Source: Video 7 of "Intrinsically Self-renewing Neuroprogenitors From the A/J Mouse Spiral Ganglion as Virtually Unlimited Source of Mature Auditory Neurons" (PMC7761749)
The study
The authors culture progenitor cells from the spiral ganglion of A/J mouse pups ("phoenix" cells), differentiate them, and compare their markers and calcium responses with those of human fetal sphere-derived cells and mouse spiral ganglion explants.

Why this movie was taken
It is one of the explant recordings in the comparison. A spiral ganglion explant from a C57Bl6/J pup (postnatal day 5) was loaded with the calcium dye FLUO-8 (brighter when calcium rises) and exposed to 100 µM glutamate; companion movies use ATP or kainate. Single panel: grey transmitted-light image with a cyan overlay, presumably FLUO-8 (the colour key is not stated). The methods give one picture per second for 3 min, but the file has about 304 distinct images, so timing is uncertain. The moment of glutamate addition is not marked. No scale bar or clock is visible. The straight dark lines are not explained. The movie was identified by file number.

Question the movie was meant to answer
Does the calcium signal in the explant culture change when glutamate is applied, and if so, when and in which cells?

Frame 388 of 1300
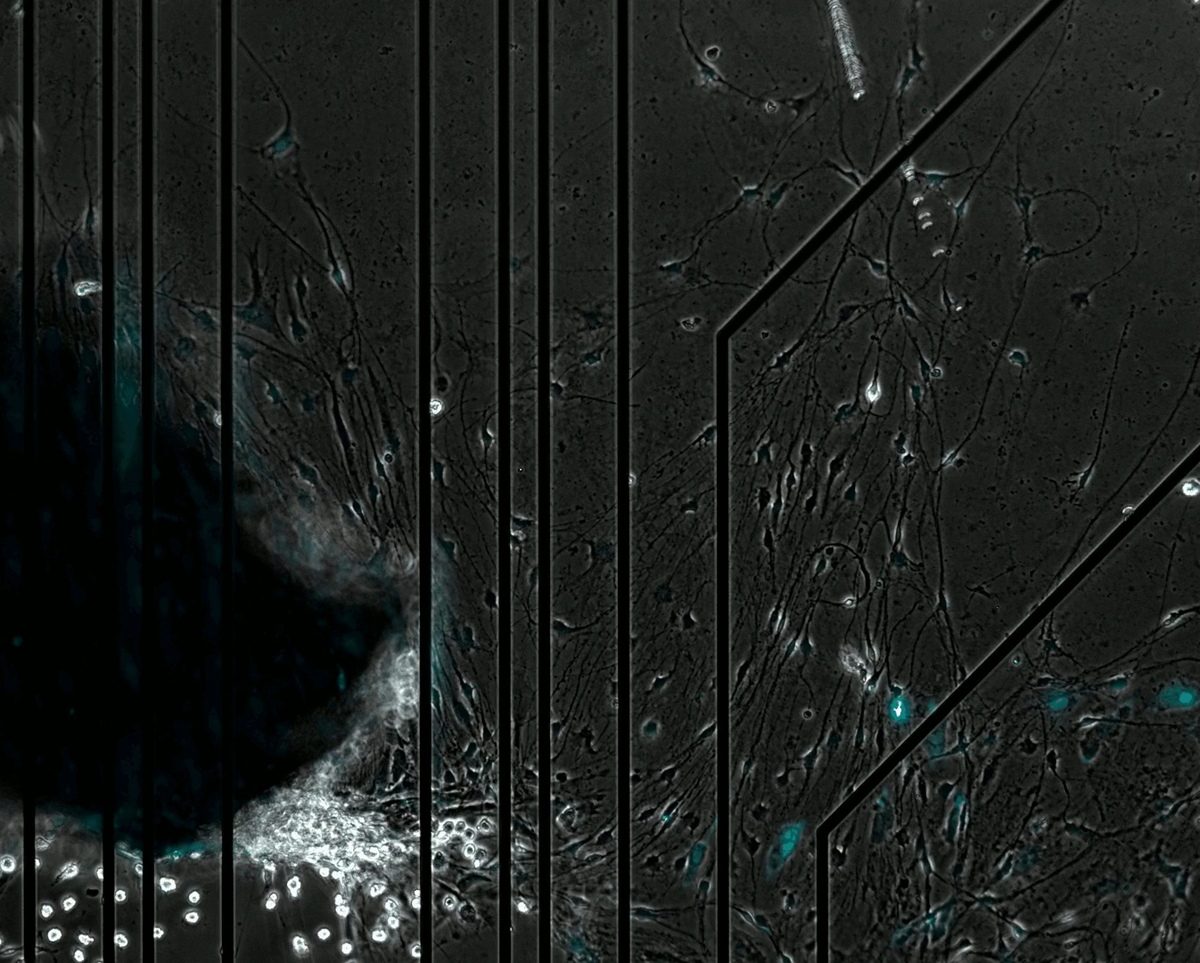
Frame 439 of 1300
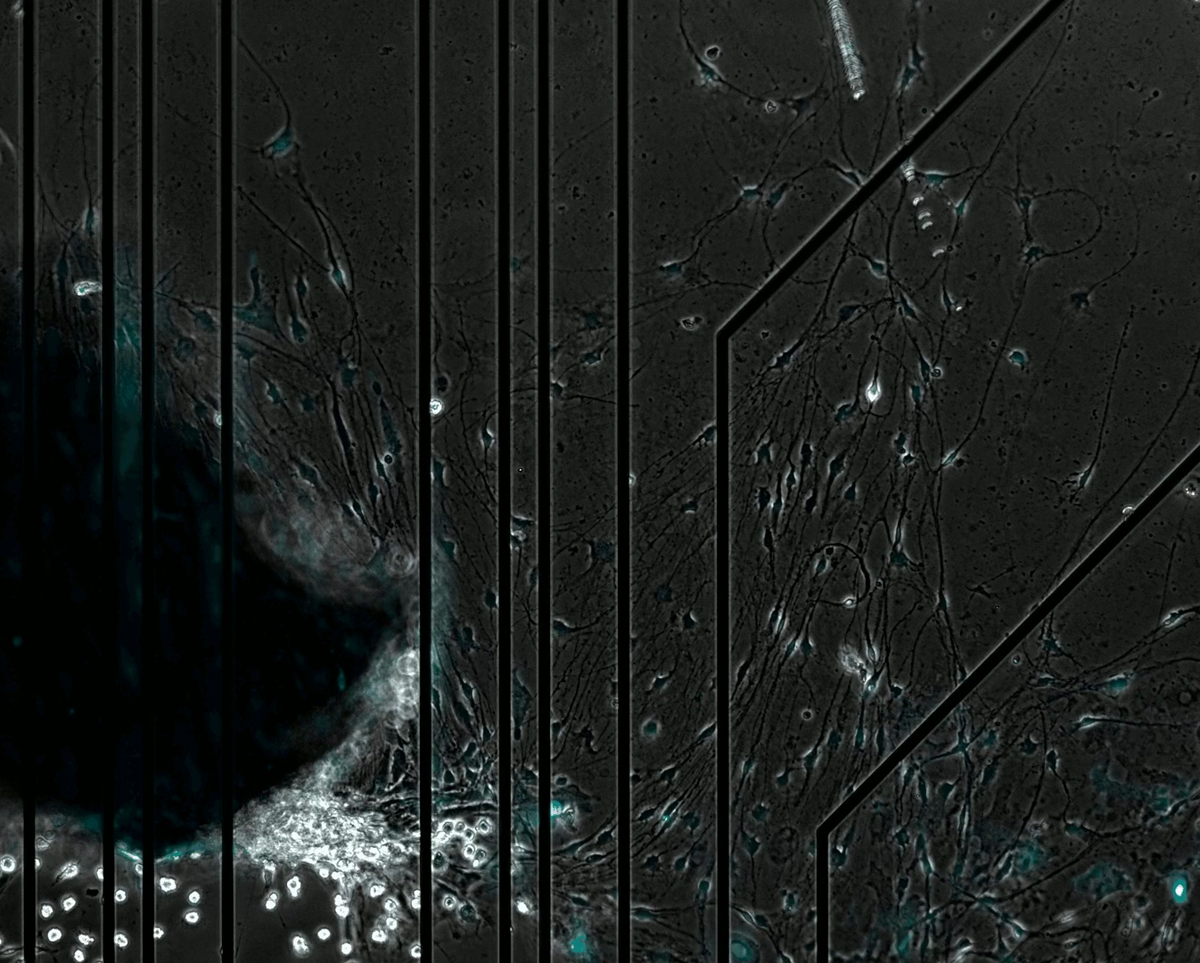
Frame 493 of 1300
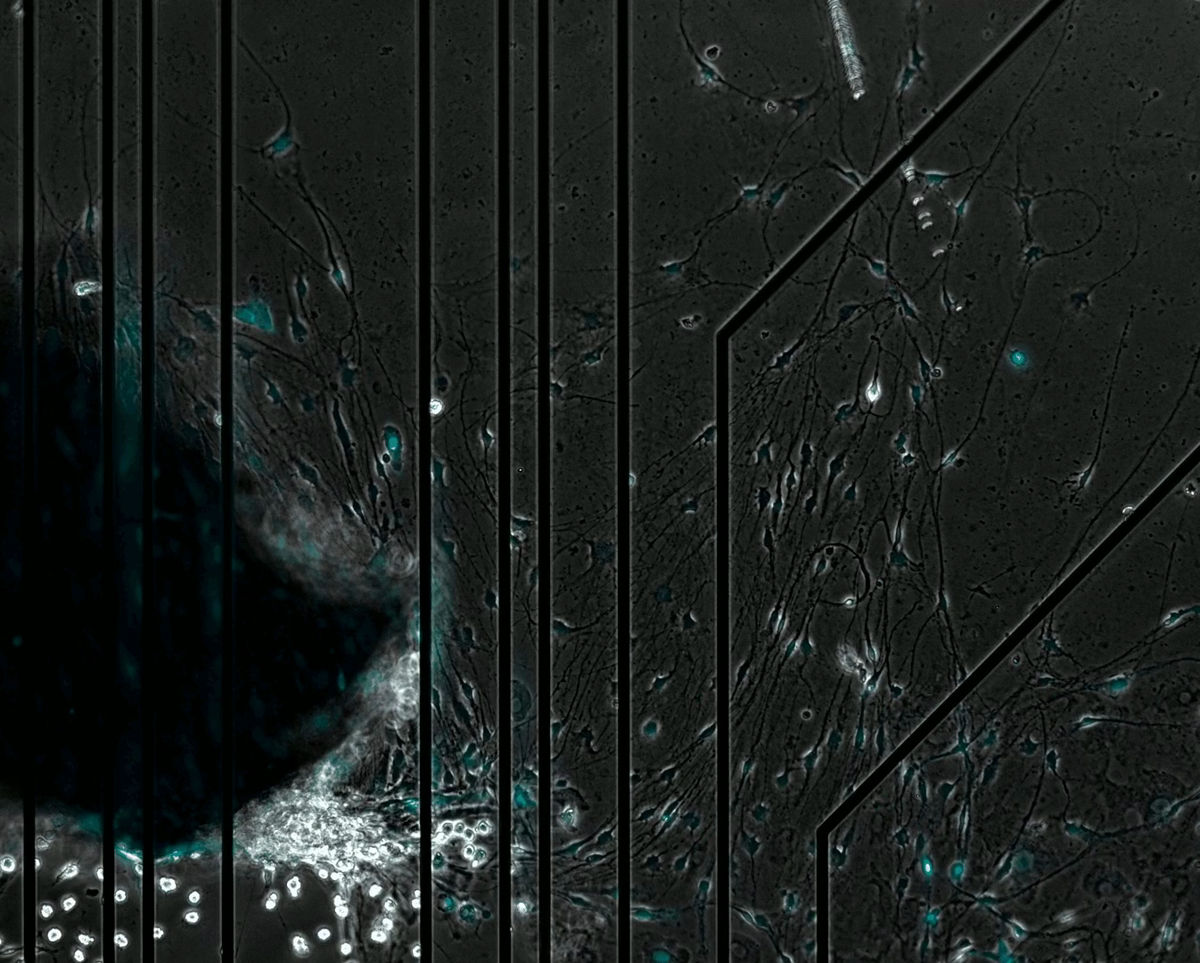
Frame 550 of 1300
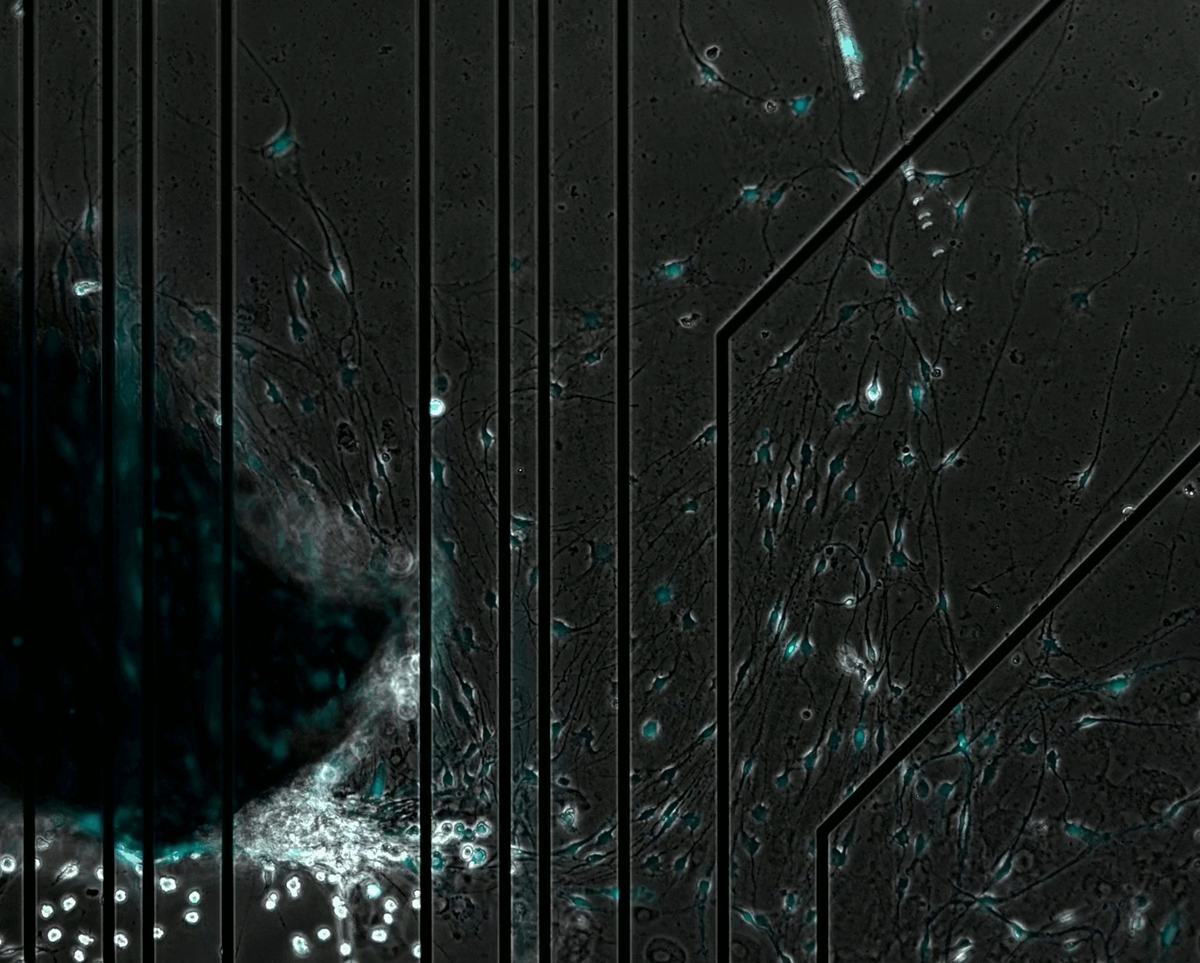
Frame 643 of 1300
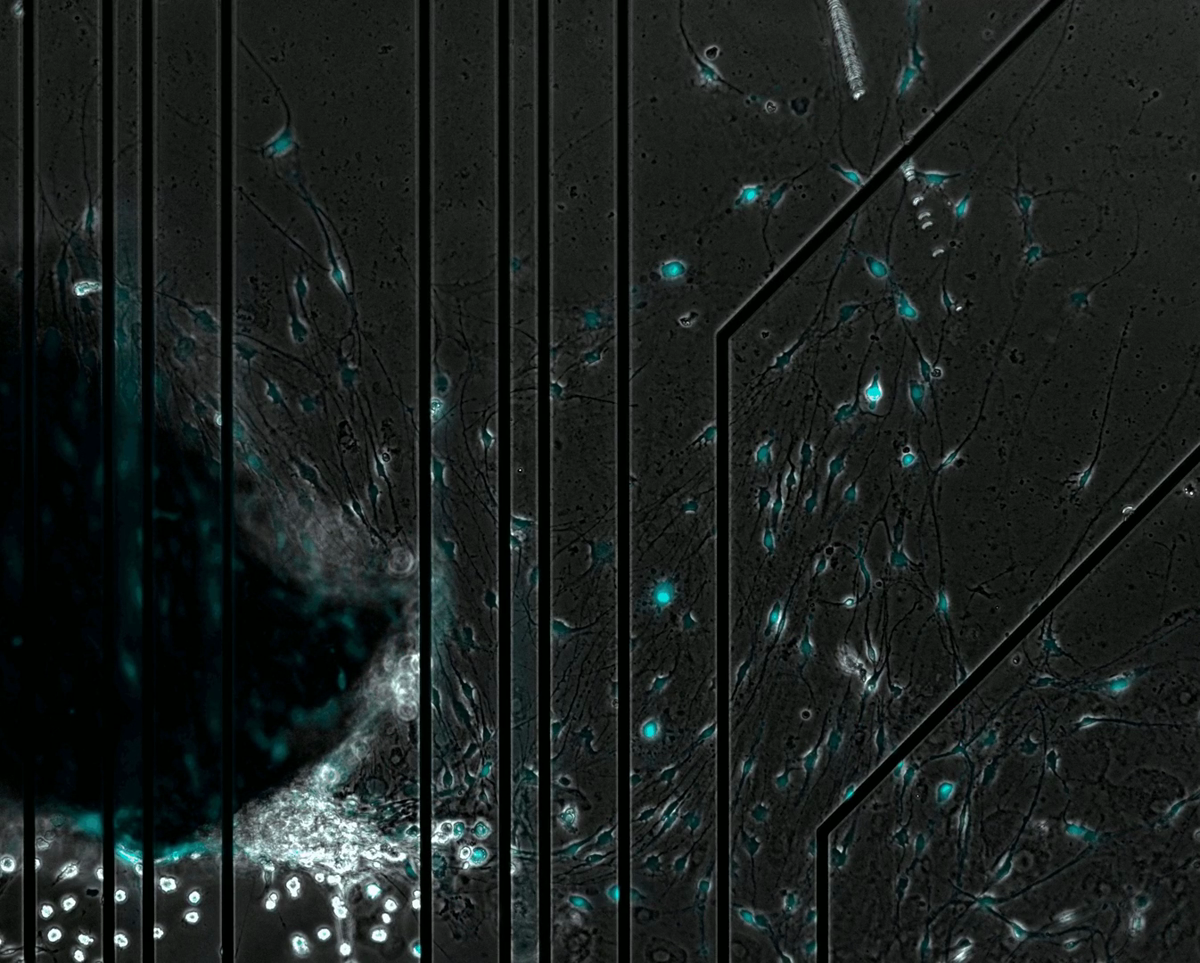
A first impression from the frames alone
Early surgers fail within one or two images, while several late surgers hold high signal to the end. Cells that surge at 351, 401 or 451 are mostly lost by the next image or two. The process-bearing cell above the core holds high signal from about 751 to 1300. A star-shaped cell and a branched cell beside the explant tip brighten strongly by about 1003 and are still whole at 1300. Interval from surge to failure may therefore lengthen with later onset. This could mean two cell classes, a stressor that fades, or stronger buffering and volume control in slow climbers. Late onset also leaves less time to observe failure, so censoring must be handled.

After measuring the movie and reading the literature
Slow-brightening cells keep their dye longer
In one mouse inner-ear ganglion culture given glutamate, 29 of 33 cells that brightened early lost their calcium dye within two images, against 1 of 64 that brightened later, and slower climbers generally lasted longer.

What cannot be tested comes first: there is one glutamate explant, no vehicle control, no death stain, no cell labels and no clock. Glutamate as cause, lysis as mechanism and cell identity are therefore inferred. The rest is counted.

The file is about 26 images held roughly 50 frames each. At image 7 the transmitted light steps down and cyan begins to climb. Many cells then brighten and go dark. This is failure rather than recovery in most: 83 of 90 lost dye within two images of their peak, and 66 of 90 have a phase pattern more altered than nine-tenths of the held cells; 24 do not. Montages show swelling or rounding, then a ghost.

The reader's pattern survives censoring. Of 33 sites surging by image 12, 29 lost dye within two images and two held; of 64 surging at images 16-22, one did, and 13 did ever. Each image of later onset roughly halves the odds of loss, at every threshold tried and with position included. One named example is awkward: the process-bearing cell above the core crossed threshold at image 12 and held.

The meaning is narrower than 'early and late surgers'. 156 of 161 sites leave baseline at images 8-14; the later ones mostly climb more slowly. Among sites surging at the same image, each extra image of climb lowers the hazard by about a quarter (0.72, 0.59-0.82). I favour one injury process running at different speeds. Against a pure speed account, start time has its own effect (0.83), the link is absent in some strata, and threshold-defined onsets lengthen more than proportionally, partly because a slow ramp crosses a fixed level long before failure. A fading insult is possible: loss peaks at image 14 and stops by 25-26, as exhaustion of frail cells would also give. For cell classes, the eight earliest sites have large dye footprints, but lost and held cells do not differ in shape and larger area goes with lower hazard in the joint model.

The other movies behave differently. In the ATP explant 85 cells darken, none abruptly, with phase unchanged; phoenix cells under glutamate lose 3 of 231 strong risers, human cells 0 of 10; kainate does almost nothing.

The paper calls the explant response a transient, shows one still (Fig. 7L) and plots no explant kinetics. Uneven, delayed calcium failure at this dose is known in cortical neurons. What is left is a per-cell climb-speed and survival link in a single movie, useful mainly as a warning against reading it as healthy signalling.

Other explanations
1. Fading stressor (about 20%, may coexist). For: loss per intact cell peaks at image 14 (16/139) and is 0/71 at images 25-26; freshly surged cells fail 29/63 cell-images at 13-15 but 1/61 at 19-21. Against: the same-image climb-speed effect. Using up of frail cells gives the same curve; age, onset and calendar time cannot be fully separated.
2. Two cell classes (about 15%). For: the 8 earliest sites have large dye footprints (median 299 px vs 134 lost, 129 held), area falls with onset (rho -0.25, p=0.001), consistent with flat cells. Against: lost and held do not differ in area (p=0.65), eccentricity (p=0.16) or solidity (p=0.22); in the joint model larger area goes with LOWER hazard (0.72, 0.55-0.84); pre-stimulus phase contrast predicts nothing (p=0.91, 0.85). No markers, and footprint is measured at surge, so it is not a clean shape test.
3. Threshold artefact, partly true: a slow ramp crosses a fixed level without a jump, while a terminal spike defines onset in early cells (last step >=25 levels: 100% of losses at images 8-12, 0% at 20-26). It inflates the effect; half-peak and step onsets keep the order.
4. Censoring alone: excluded; 1/64 vs 29/33 within a fully observed 2-image window.
5. Uneven image timing: cannot explain different fates from the same onset image.
6. Injury unrelated to glutamate (osmotic or mechanical addition, dye, light): not excluded. ATP and kainate explants survive handling, one of each only.

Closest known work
Nearest opened: PMC9313431, 100 uM glutamate on rat cortical neurons, delayed calcium deregulation; some neurons fail and others hold. Same: uneven calcium failure under the same dose. Differs: cell type, 4-min imaging; passages read do not relate onset or climb speed to time until dye loss.
PMC6394642 (opened): 100 uM glutamate, delayed deregulation with mitochondrial depolarisation. Differs: no per-cell onset-to-loss analysis in passages read.
PMC6294780 (opened): order of events before sudden membrane rupture in pyroptotic macrophages. Differs: cell and trigger.
PMC13162952 (opened): review of spiral ganglion glutamate work; calcium imaging on acutely isolated cells, toxicity by viability and morphology; cites Steinbach & Lutz 2007 on explant apoptosis (not opened).
PMC5121579 (abstract only): glutamate necrosis and apoptosis in spiral ganglion neurons.
Left as new: only the per-cell link between climb speed or onset and survival interval, in one explant movie. Older papers outside the open collection may hold it.

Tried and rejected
Baseline dye as predictor of loss: p=0.86, though baseline correlates weakly with earlier onset (rho -0.21, p=0.006). Signal level at images 9-10 vs later loss: weak (rho -0.26). Phase contrast as shape proxy: nothing. Dye-footprint shape: mixed, area effect opposite in sign to the early-large-cell impression. Neighbour-to-neighbour spread of loss: 3.9 vs 4.5 images by chance, p=0.06. Purely regional rule: rejected. The first drop count in Video 8 (111) is not failure: 0/85 abrupt, phase unchanged.

